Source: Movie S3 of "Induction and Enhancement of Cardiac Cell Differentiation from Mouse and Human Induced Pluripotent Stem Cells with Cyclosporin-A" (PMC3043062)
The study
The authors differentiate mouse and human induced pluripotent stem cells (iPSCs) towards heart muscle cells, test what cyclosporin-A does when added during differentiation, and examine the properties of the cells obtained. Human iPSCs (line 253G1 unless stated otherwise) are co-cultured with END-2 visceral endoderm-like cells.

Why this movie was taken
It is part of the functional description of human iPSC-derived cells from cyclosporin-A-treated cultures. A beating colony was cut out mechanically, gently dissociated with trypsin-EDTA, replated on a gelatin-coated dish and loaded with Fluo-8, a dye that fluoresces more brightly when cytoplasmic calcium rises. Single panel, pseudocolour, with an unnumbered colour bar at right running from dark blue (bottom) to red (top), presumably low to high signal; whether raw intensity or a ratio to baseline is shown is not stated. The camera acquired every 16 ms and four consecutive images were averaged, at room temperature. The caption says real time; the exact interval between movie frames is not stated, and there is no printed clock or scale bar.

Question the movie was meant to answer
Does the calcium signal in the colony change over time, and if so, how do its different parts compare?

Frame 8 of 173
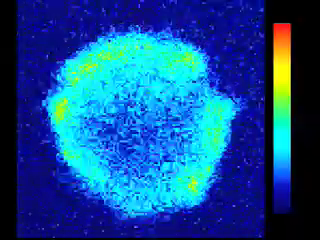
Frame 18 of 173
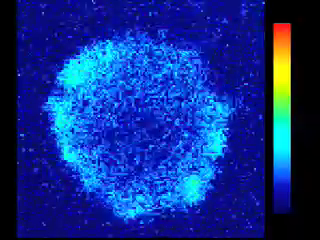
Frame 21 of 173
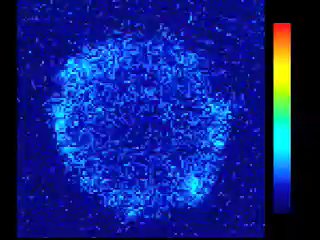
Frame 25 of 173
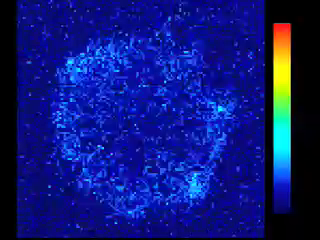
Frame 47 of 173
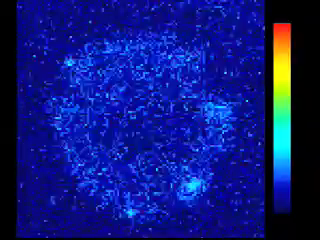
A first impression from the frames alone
Neighbouring rim regions fire together but recover apart after every beat. Seen: upper left and upper right both reach mid-scale in upstroke frames 8, 71 and 138 and are both strong at the peak (frames 10, 74, 143). By frames 18, 80 and 148 the upper right is near the interior's level, while the upper left and left flank stay raised. The notes' measurements give 26-33% of the upper left's own rise left ten frames after upstroke, against 11-17% for the upper right, so peak height does not explain it. Inference: calcium transient duration differs locally within one electrically shared rhythm, from slower SERCA or sodium-calcium exchange, longer action potentials, or mixed cell subtypes. In heart tissue generally, steep recovery gradients can favour conduction block or re-entry, but none is seen here.

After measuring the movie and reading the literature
One small rim patch clears calcium late
In the one beating ball of stem-cell-derived heart cells filmed, a small patch at the upper left lit up with the rest but took roughly a fifth of a second longer to go dark than the upper right, on 3 of 3 beats; why is untested.

What could not be tested comes first: there is one colony, three beats, no voltage, no depth reference and no second calcium movie. The pattern is measured; its cause is not.

Every region rises within about a frame of the others, but they do not recover alike. Converting colour to signal with the movie's own bar, the upper left and upper right have nearly the same peak and rest, so an unknown monotone display scale cannot create their difference. The upper left takes 12.2-12.3 frames to lose 80% of its rise and the upper right 8.7-9.8, on 3 of 3 beats. Bootstrap intervals exclude zero each time. Using Fig. 3A's time axis the lag is about 170-245 ms. Raw colour thresholds, wide sectors, an alternative baseline, onset correction and shifted boxes all keep it. Of 747 overlapping windows, all 31 that are more than a frame slow on every beat lie at the upper left.

The first reader's picture is narrowed in three ways. The slow zone is one patch about 15 micrometres wide, perhaps one or two cells, though no boundaries are visible. The left flank recovers at the whole colony's rate and stays bright largely because it peaks higher, while the top and upper right are unusually fast. Firing has a small repeated order, top and upper right first, lower left last.

One measurement cuts against a purely cellular reading. At the upper left, decay slows toward the outer edge, and the inner ring differs from its upper-right counterpart by only 0.4 frame on the third beat. That edge moves in about 3 pixels and returns during the decay, so contraction may add to the rim effect. It should not explain all of it, because sectors that hold the whole moving edge keep a gap of about 2-3 frames. Movement in depth stays open.

The likeliest meaning, inferred, is a local difference in calcium removal or buffering under a shared trigger. Longer action potentials, dye effects and movement are live rivals.

The paper calls the transient synchronized and plots other regions; its other figures and movies carry no calcium data. The kind of result is known: adjacent mouse-heart myocytes vary by 30-60% in decay constant with the same dye, and human stem-cell clusters contain regions of different action-potential duration. What remains is a modest new example in one colony, with no bearing on arrhythmia.

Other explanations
1. Contraction or focus change (about 14%). For: the upper-left edge moves in about 3 px and returns around frames +10 to +13, and T80 rises toward that edge. Against: wide-sector integrals keep the gap (12.5/12.0/12.0 against 9.9/8.6/10.1), as do 5 px box shifts. Depth movement is not excluded.
2. Longer local action potential or different cardiac subtype (about 14%). For: PMC4700458 maps such regions in stem-cell clusters; the broad fast top/upper right could be one. Against: there cells were alike at about 100 um and differed toward mm scale; this colony is about 80-90 um. No voltage here.
3. Dye load, buffering or Fluo-8 saturation (about 10%). For: a high-affinity dye can lengthen decay. Against: peak matched and rest nearly so; the lower-right spot with the highest resting signal recovers sooner (11.0/10.4/11.0); r=0.04 with peak.
4. Display artefact (about 2%). For: parts of the colour bar are nearly degenerate and the display seems not fully linear. Against: matched-peak comparison, raw-colour thresholds, and a rough recalibration to Fig. 3A giving 12.5-12.7 against 8.8-9.9.
5. Late activation: rejected as main cause; half-rise differs by at most 0.14 frame against a T80 gap of 2.4-3.5. Across sectors, though, later starters do tend to finish later (r=-0.66 between early rise and T80).

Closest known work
PMC4290493 (opened), nearest: Fluo-8 in intact mouse heart; adjacent myocytes under one rhythm vary by 30-60% of the index cell's decay constant. Same: dye, neighbour-scale decay differences under shared beats. Differs: adult mouse heart, confocal.
PMC4700458 (opened): voltage maps of dissected human ES-derived clusters with distinct APD regions under common pacing. Same: regional recovery differences in a stem-cell cluster. Differs: voltage, larger scale.
PMC3069979 (opened): line-scan calcium in human iPSC cardiomyocytes and small clusters; passages read give no regional decay map.
PMC9527927 (search summary only): subcellular SERCA2a heterogeneity in heart failure.
Left as new: one calcium example in one human iPSC colony, which the source paper does not analyse.

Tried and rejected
Peak height: no correlation with T80. Top-of-bar saturation: 0-102 pixels per peak frame. Repeated frames: none, consecutive frames all differ. Late onset, baseline choice and box placement: the gap survives all three. Edge motion: present; it may add to the outermost rim but does not remove the sector gap. Left flank as equally slow: not upheld. Uniqueness of the upper left: only at the >1-frame, all-beats criterion (31 of 31 windows); among the 60 slowest windows 47 are upper left and the rest include the bottom rim. Slow spots near the dim centre not pursued: weak signal. Conduction block or re-entry: not seen in three beats. The first placebo run failed for memory and was rerun.

